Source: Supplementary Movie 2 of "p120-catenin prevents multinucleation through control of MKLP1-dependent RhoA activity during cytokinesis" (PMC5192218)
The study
P120-catenin (p120) is a protein known for its role in cadherin-based cell–cell adhesion. The authors remove it from mouse mammary tumour cells and human cancer cell lines and test what this does to cell division.

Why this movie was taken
It is the knockdown half of a pair, filmed at high magnification to follow single cells through mitosis and cytokinesis. The cells are human U2OS cells carrying a doxycycline-inducible shRNA against p120 (p120-iKD). Here they were treated with doxycycline, so p120 is depleted; Supplementary Movie 1 shows the untreated control. One panel: a 100X merge of transmitted light (DIC, grey), which shows the cell outline and surface, and H2B-mCherry (red), which labels chromatin. The printed clock runs from 00:00 to 00:56 over 29 frames, about 2 min apart if evenly spaced; its units are not stated but are read here as hours:minutes. Scale bar 10 µm.

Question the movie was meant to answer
How do the cell outline and the chromosomes behave as a p120-depleted cell goes through division, and what is the outcome?

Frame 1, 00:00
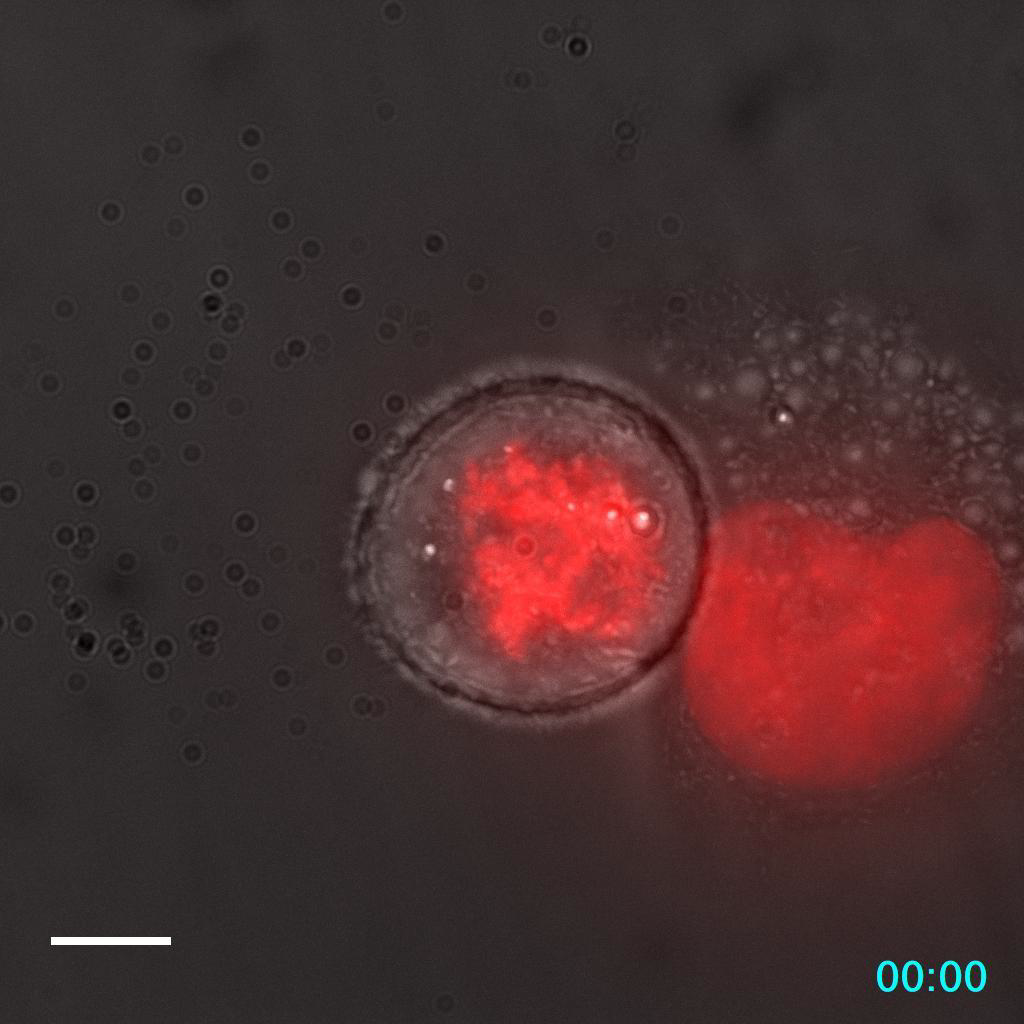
The central U2OS cell is in mitosis: it has rounded into a sphere almost 30 µm across, and H2B-mCherry shows its chromatin condensed into a clumpy, jagged-edged mass with no smooth nuclear border. Normally the spindle gathers chromosomes into a plate, and once every kinetochore is attached, the anaphase-promoting complex lets sister chromatids separate. The spindle midzone then directs RhoA to activate actin and myosin II at the equator, where a furrow closes, while the polar cortex stays calm enough to hold both daughters in shape. p120 is best known for stabilising cadherins, but in other systems it also acts on Rho signalling, for example by binding the Rho antagonist MRIP in lobular breast cancer cells (PMC4381336), so its depletion could disturb this cortical contraction even in a cell with few neighbours. That is what the movie can test.

For now the cortex looks evenly tensed, with a smooth, nearly circular outline and no large blebs or furrow. The chromosomes spread over roughly 16 µm and sit somewhat off-centre, toward the neighbour; this is probably prometaphase, though a metaphase plate seen face-on could look similar. The adjacent cell is in interphase, spread and vesicle-rich, with diffuse chromatin in an indented nucleus about 27 by 23 µm. That is no larger than the untreated interphase neighbour in Supplementary Movie 1, so its size gives no reason to suspect extra DNA from an earlier failed division.

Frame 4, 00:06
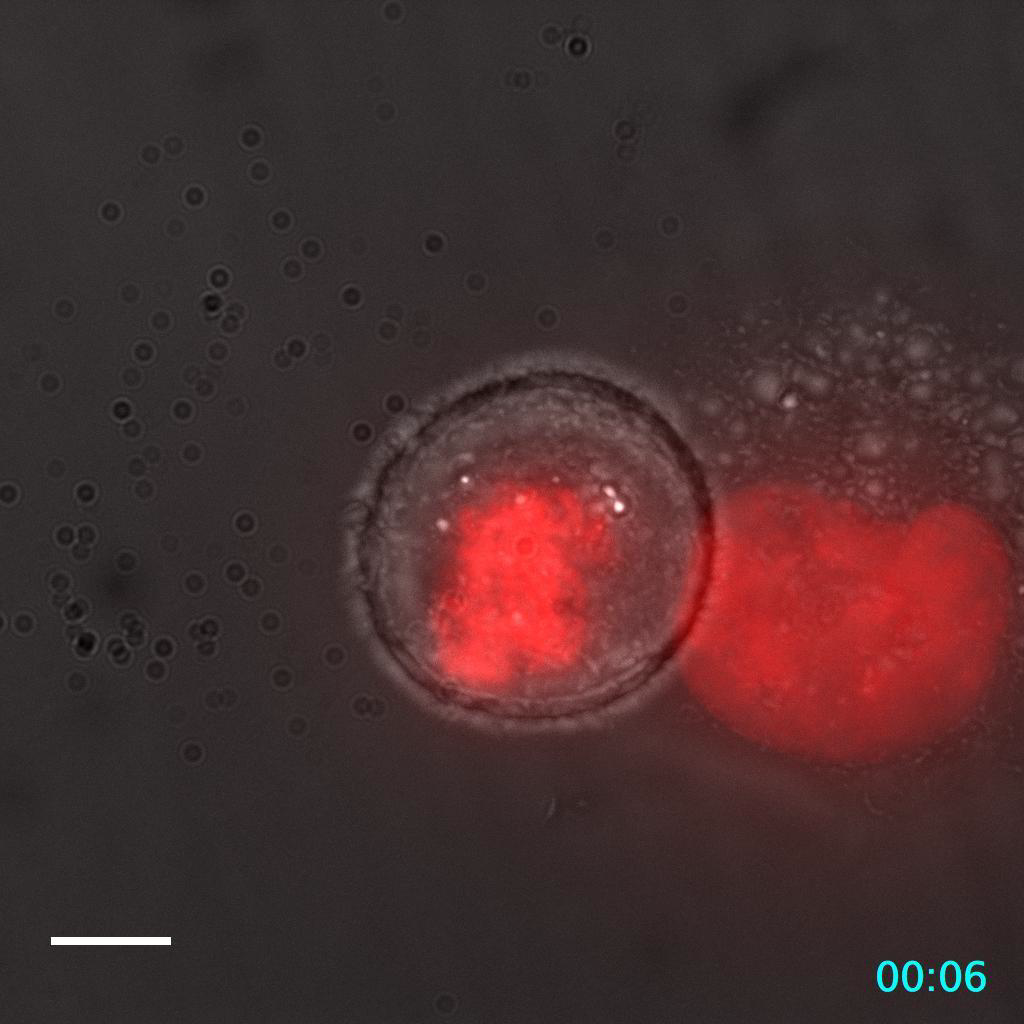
The spindle is gathering the chromosomes and probably turning as a whole. By 00:02 the chromatin forms a ring around a paler centre, as expected when chromosomes encircle a spindle viewed nearly end-on. That supports the face-on alternative in the first note, although in other human cells such rings also form in prometaphase, before a true plate. The ring then slants and collapses into a band about 11 µm wide but still roughly 17 µm long, displaced away from the neighbour. Losing width but not length within a few minutes suggests the ring is tipping toward edge-on, probably as cortical dynein pulls on astral microtubules; congression could add to the narrowing. The band remains thick and ragged, with a dimmer lobe on the side facing the neighbour, so alignment may be incomplete or the plate still tilted.

Sister chromatids show no separation. The cortex stays round and smooth, so p120 depletion has not visibly disturbed mitotic rounding here.

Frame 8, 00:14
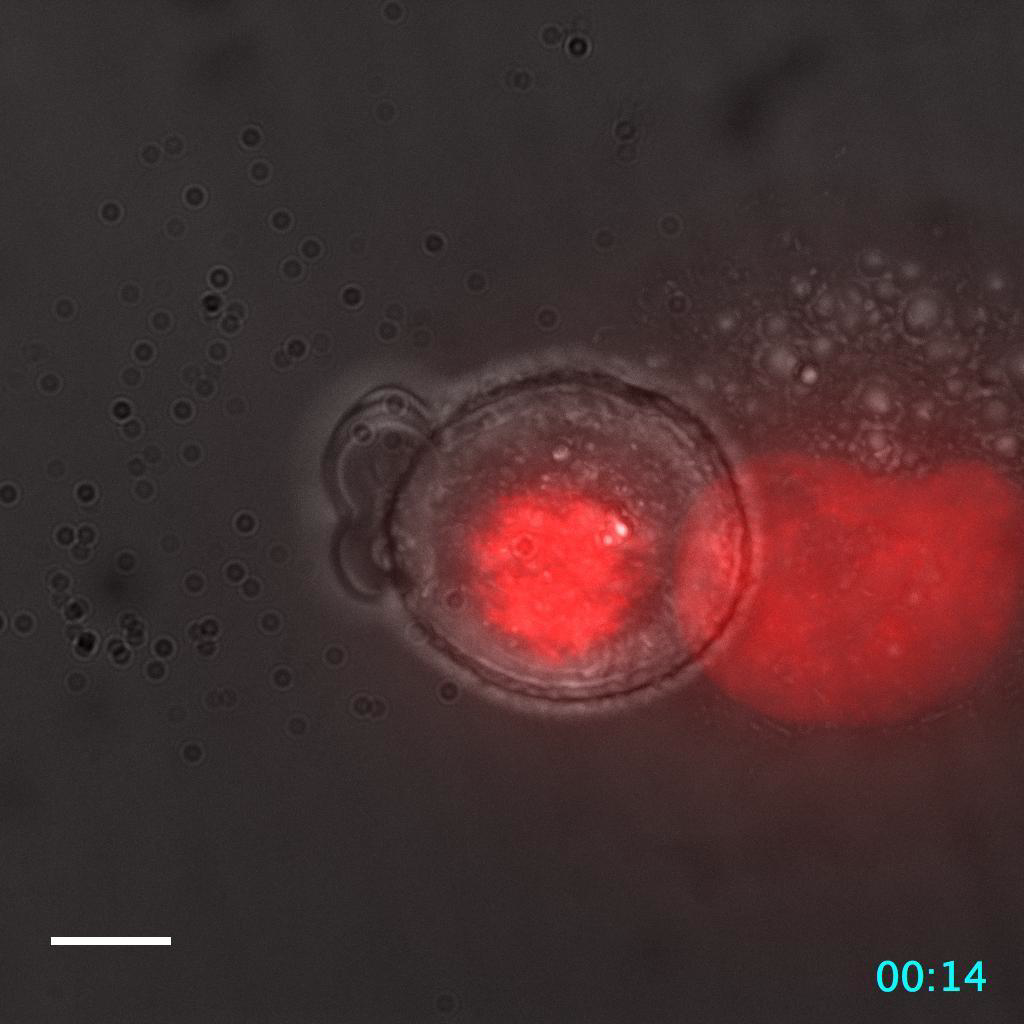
The cortex has lost its hold on the membrane, and the cell is blebbing. The outline stayed smooth through 00:12, but by 00:14 large, clear bulges stand up to about 8 µm out from the side away from the neighbour, roughly where a spindle pole would lie if the chromatin band marked the plate. Bulges this fast and clear, with no obvious organelles or chromatin, fit pressure pushing membrane off a ruptured or weakly attached actin cortex. Meanwhile the main body has become slightly oval, suggesting that contractility is changing.

The chromosomes tightened to a band about 10 µm wide by 00:10, then widened and shortened to a ragged mass about 13 by 14 µm. This is probably early anaphase seen obliquely, with sister sets overlapping, but renewed plate tilting could look the same. No furrow is visible.

Small polar blebs also occur in normal anaphase, where they are thought to relieve pressure (PMC8065111); excess RhoA–myosin activity after p120 loss could exaggerate them. Whether they retract will be telling.

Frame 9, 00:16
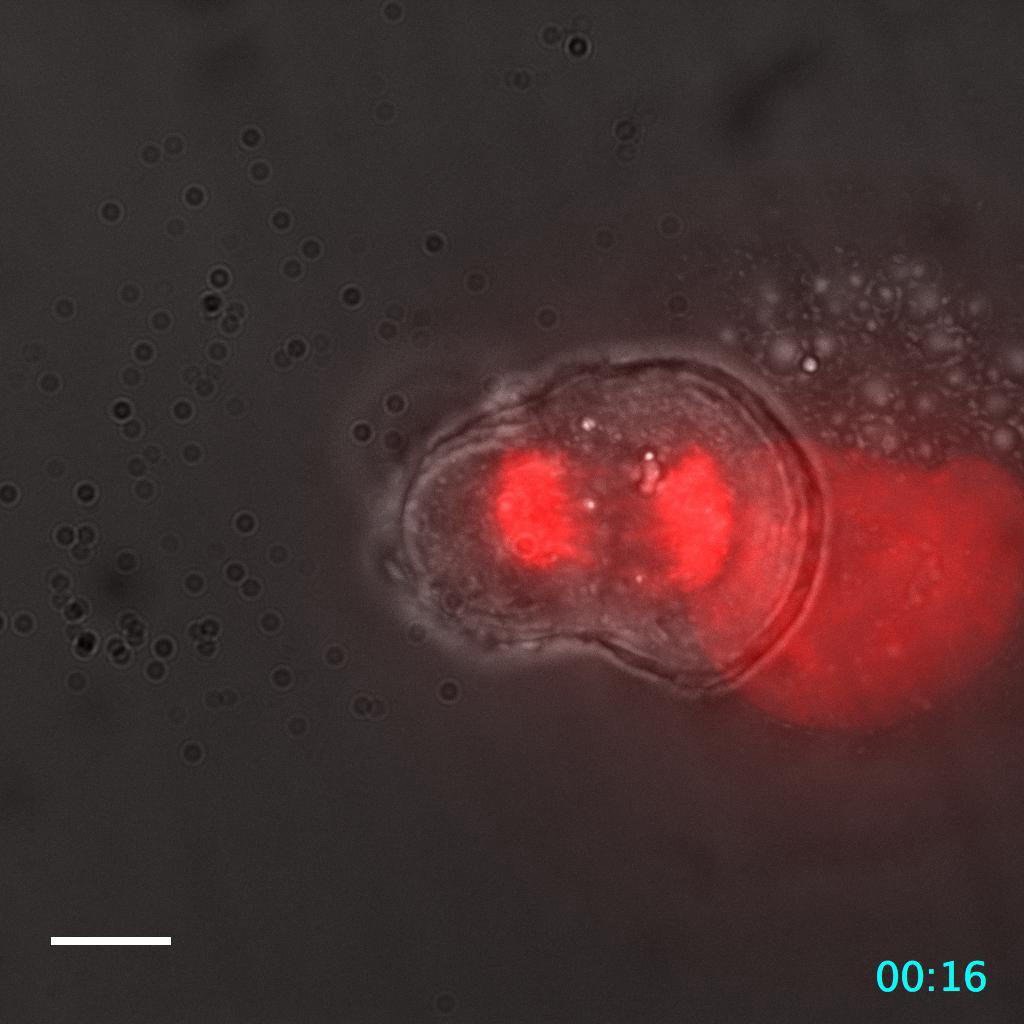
The cell is in anaphase, with furrowing under way. The sister chromatids now form two sets about 12 µm apart, centre to centre. This supports reading the 00:14 mass as overlapping sister sets. Such a wide gap within about 2 min suggests that spindle elongation is adding to chromosome-to-pole movement, although a tilting spindle would exaggerate the speed. Faint chromatin trails toward the midzone, perhaps lagging arms or out-of-focus signal, but no distinct bridge is visible.

The large blebs have retracted, leaving a wrinkled margin, so the cortex there has probably reassembled actin and myosin and pulled the membrane back. Meanwhile the opposite pole has advanced about 6 µm over the neighbour, taking the cell to about 35 µm long. Contraction at the blebbed pole probably drove cytoplasm across the still-open equator.

The equator is indenting unevenly: deeply on one flank and only shallowly, nearer the former bleb, on the other. The neighbour-side half looks larger. One-sided furrows occur in normal cells, so the imbalance is not yet a failure.

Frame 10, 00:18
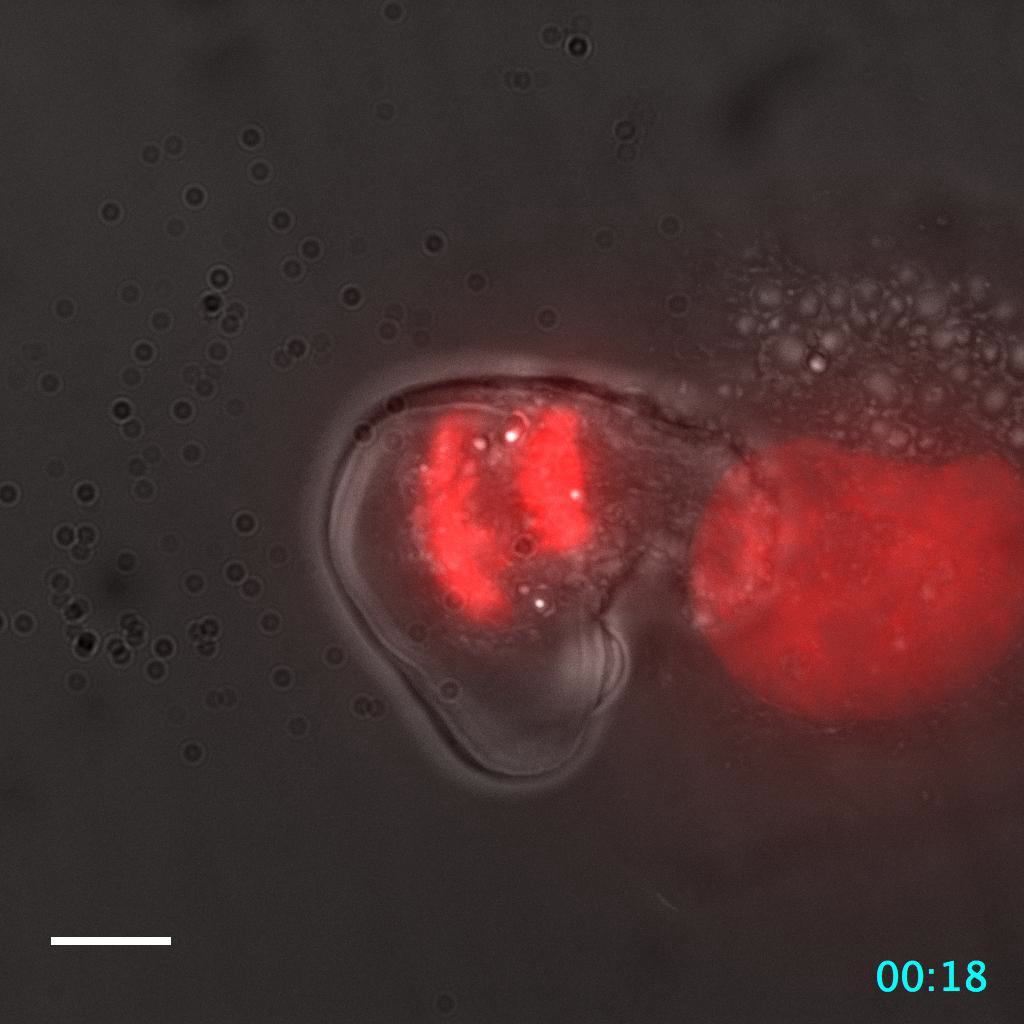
The cell's contents have surged back the other way, so furrowing is not keeping the two halves apart. The pole that was swelling over the neighbour has collapsed into a narrow, wrinkled, granular stub, while the opposite half has ballooned, with a large, nearly organelle-free lobe to one side. The neighbour-side cortex probably contracted and drove cytoplasm through the still-open equator into the half whose blebs had just retracted. In other cells, such swings arise when polar actomyosin becomes too strong or uneven and the equatorial ring loses its position. RhoA activity spreading beyond the equator after p120 loss is a plausible cause; RhoA is not imaged here, but in the p120-depleted cell of Supplementary Movie 4 a RhoA sensor is highest on one side of the dividing cell and then, 5 min later, on the other.

Both sister sets were carried along and now lie in the swollen half, with the narrowing beyond them rather than between them. They appear only about 8.5 µm apart, down from 12, so the earlier wide gap cannot be credited to spindle elongation alone; compression or tilting could explain the approach. They remain distinct.

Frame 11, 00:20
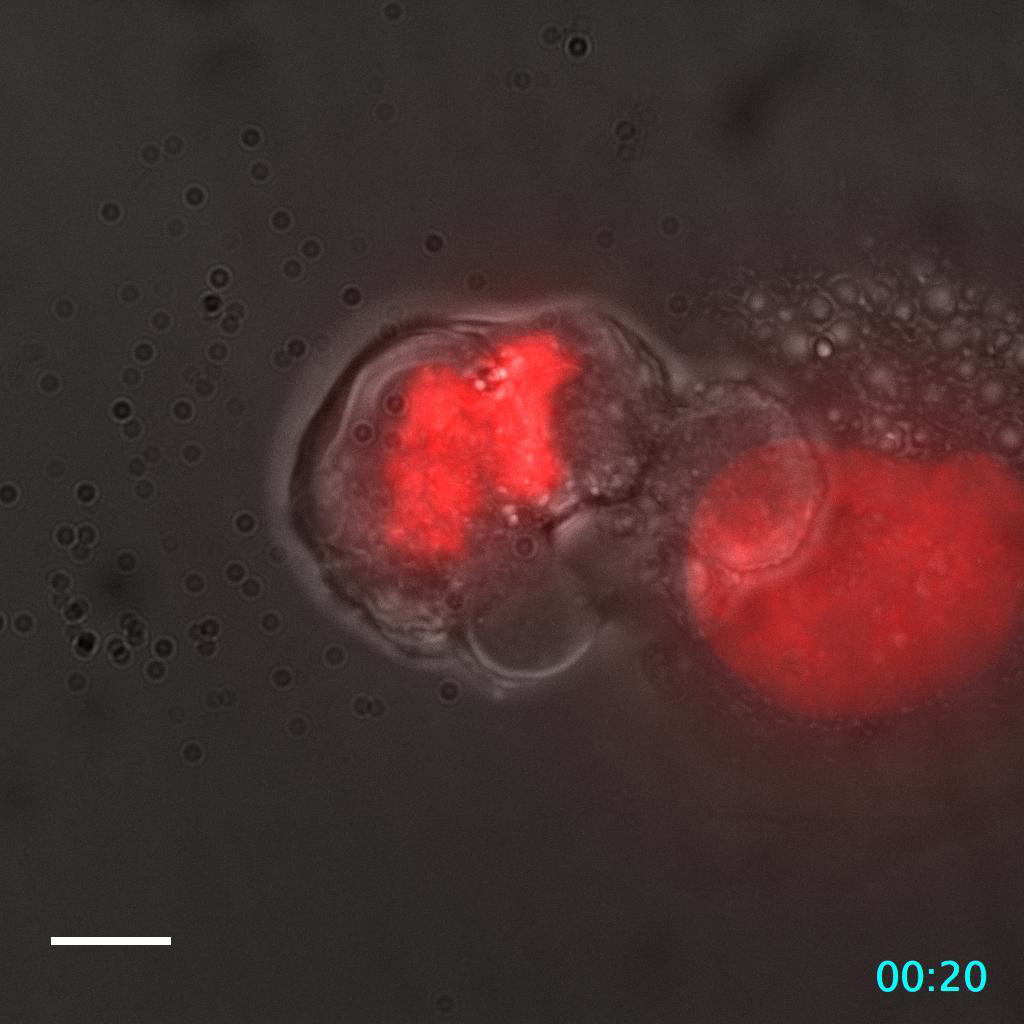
The cortex is still oscillating: the large clear lobe has collapsed within about 2 min, leaving a wrinkled margin and one smaller rounded bleb. Meanwhile, a new clear bulge about 12 µm across has swollen from the neighbour-side stub and spread over the neighbour's nucleus. Actomyosin probably reassembled under the lobe and contracted, raising pressure that drove cytoplasm back towards the stub and out through its weaker cortex. The stub therefore had not been sealed off. Such repeated reversals make the single pressure-release event of a normal anaphase a less likely explanation and favour unstable polar contractility.

The sister sets remain on the same side of the main narrowing. They are still roughly 9 µm apart centre to centre, but both look broader and they now touch or overlap. Tilting could produce this view, as could cortical squeezing, so it does not prove that they have rejoined. Creases notch both flanks near the chromatin, yet no continuous furrow passes between the sets.

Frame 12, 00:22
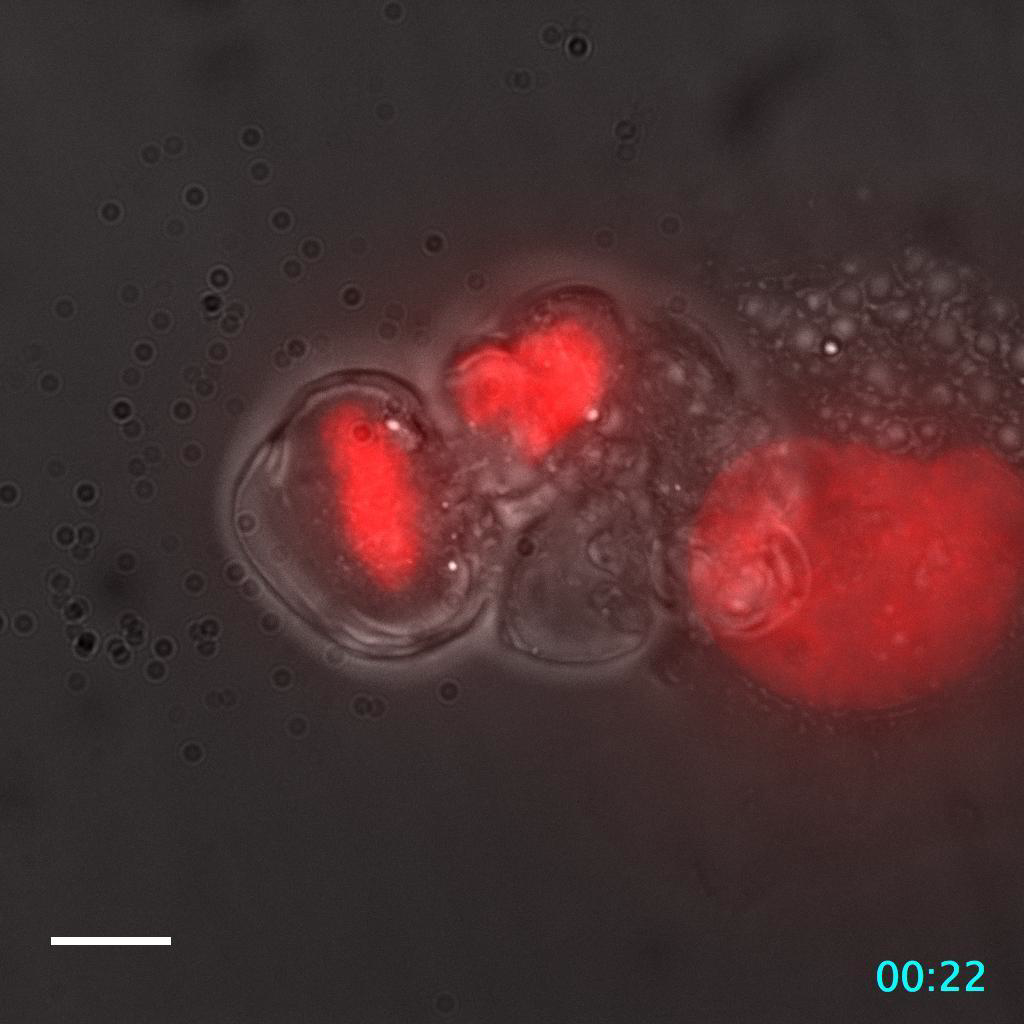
The equator has regained its place: a constriction now runs between the sister chromatin sets. Their centres have moved from about 9 to 16 µm apart within about 2 min, so the contact at 00:20 was probably tilt or cortical squeezing rather than rejoining. Renewed spindle elongation may contribute, but ingression and cytoplasmic flow could also have carried them apart. The flank creases seen at 00:20 were probably the start of this furrow, which suggests that midzone signalling to the equator still works without much p120. Granular cytoplasm about 10 µm across still seems to join the halves, so division is not complete.

The halves differ sharply. The half away from the neighbour is smooth and rounded around a compact chromatin bar. The other remains lobed: its neighbour-side bulge has shrunk and wrinkled, while a clear lobe about 13 µm wide has grown beside the furrow, and its chromatin is bent into two lobes, perhaps by an indenting cortex. Unstable contractility now appears concentrated there.

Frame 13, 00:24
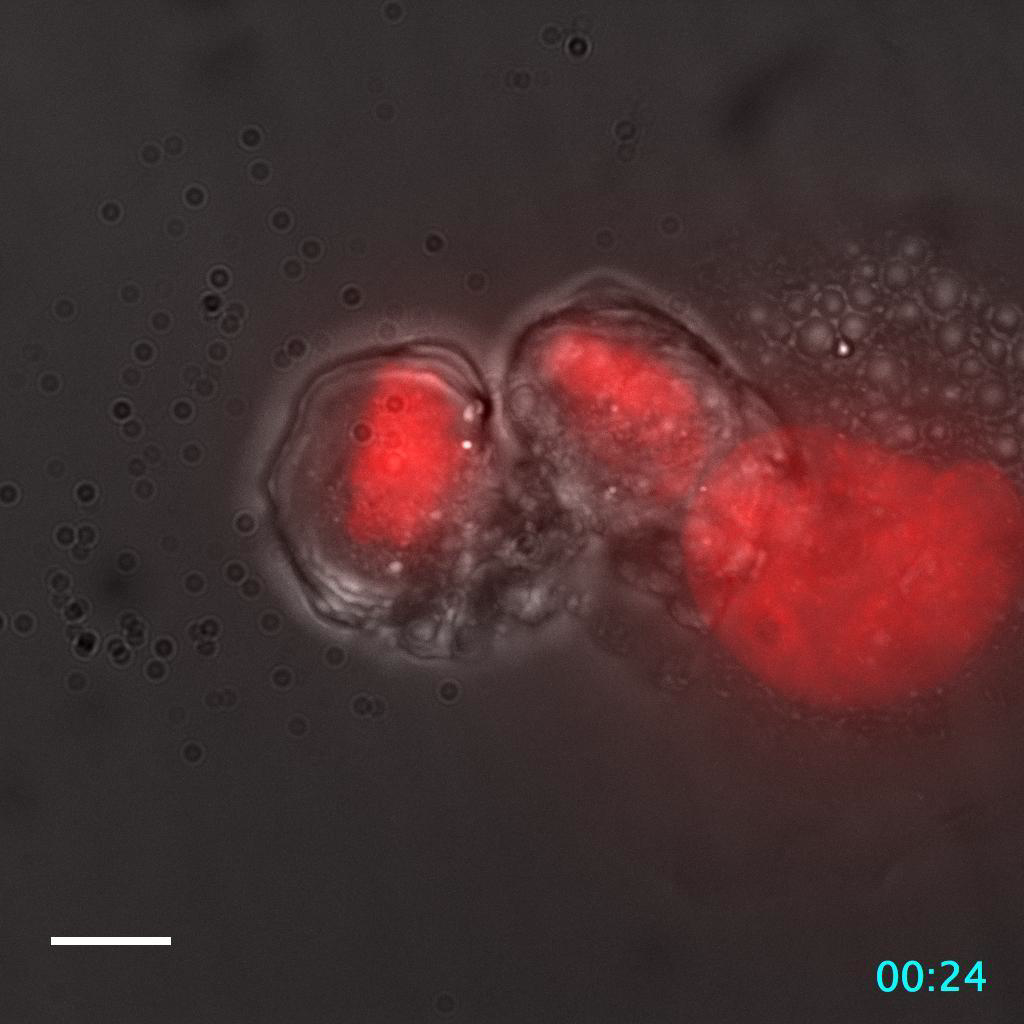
The cell is keeping its furrow between the sister chromatin sets while the cortex retracts beside it. A sharp cleft now separates the halves on one flank. On the other, the clear lobe has collapsed within about 2 min into wrinkled, granular membrane, as expected if actomyosin reassembled beneath it and contracted. Some of its fluid probably entered the neighbour-side half, which now looks fuller and smoother. The wrinkling also reaches the margin of the other half, so unstable contractility is less confined to the neighbour-side half than I suggested at 00:22.

Ingression remains lopsided: granular cytoplasm still spans the flank opposite the cleft, leaving the halves apparently connected.

The sister sets are now about 19 µm apart, up from 16, with no visible chromatin bridge. The bent set has straightened into one elongated mass, supporting temporary cortical squeezing or a changed view. Its dimmer, more diffuse H2B-mCherry could mark early decondensation, but tilt or defocus is equally plausible.

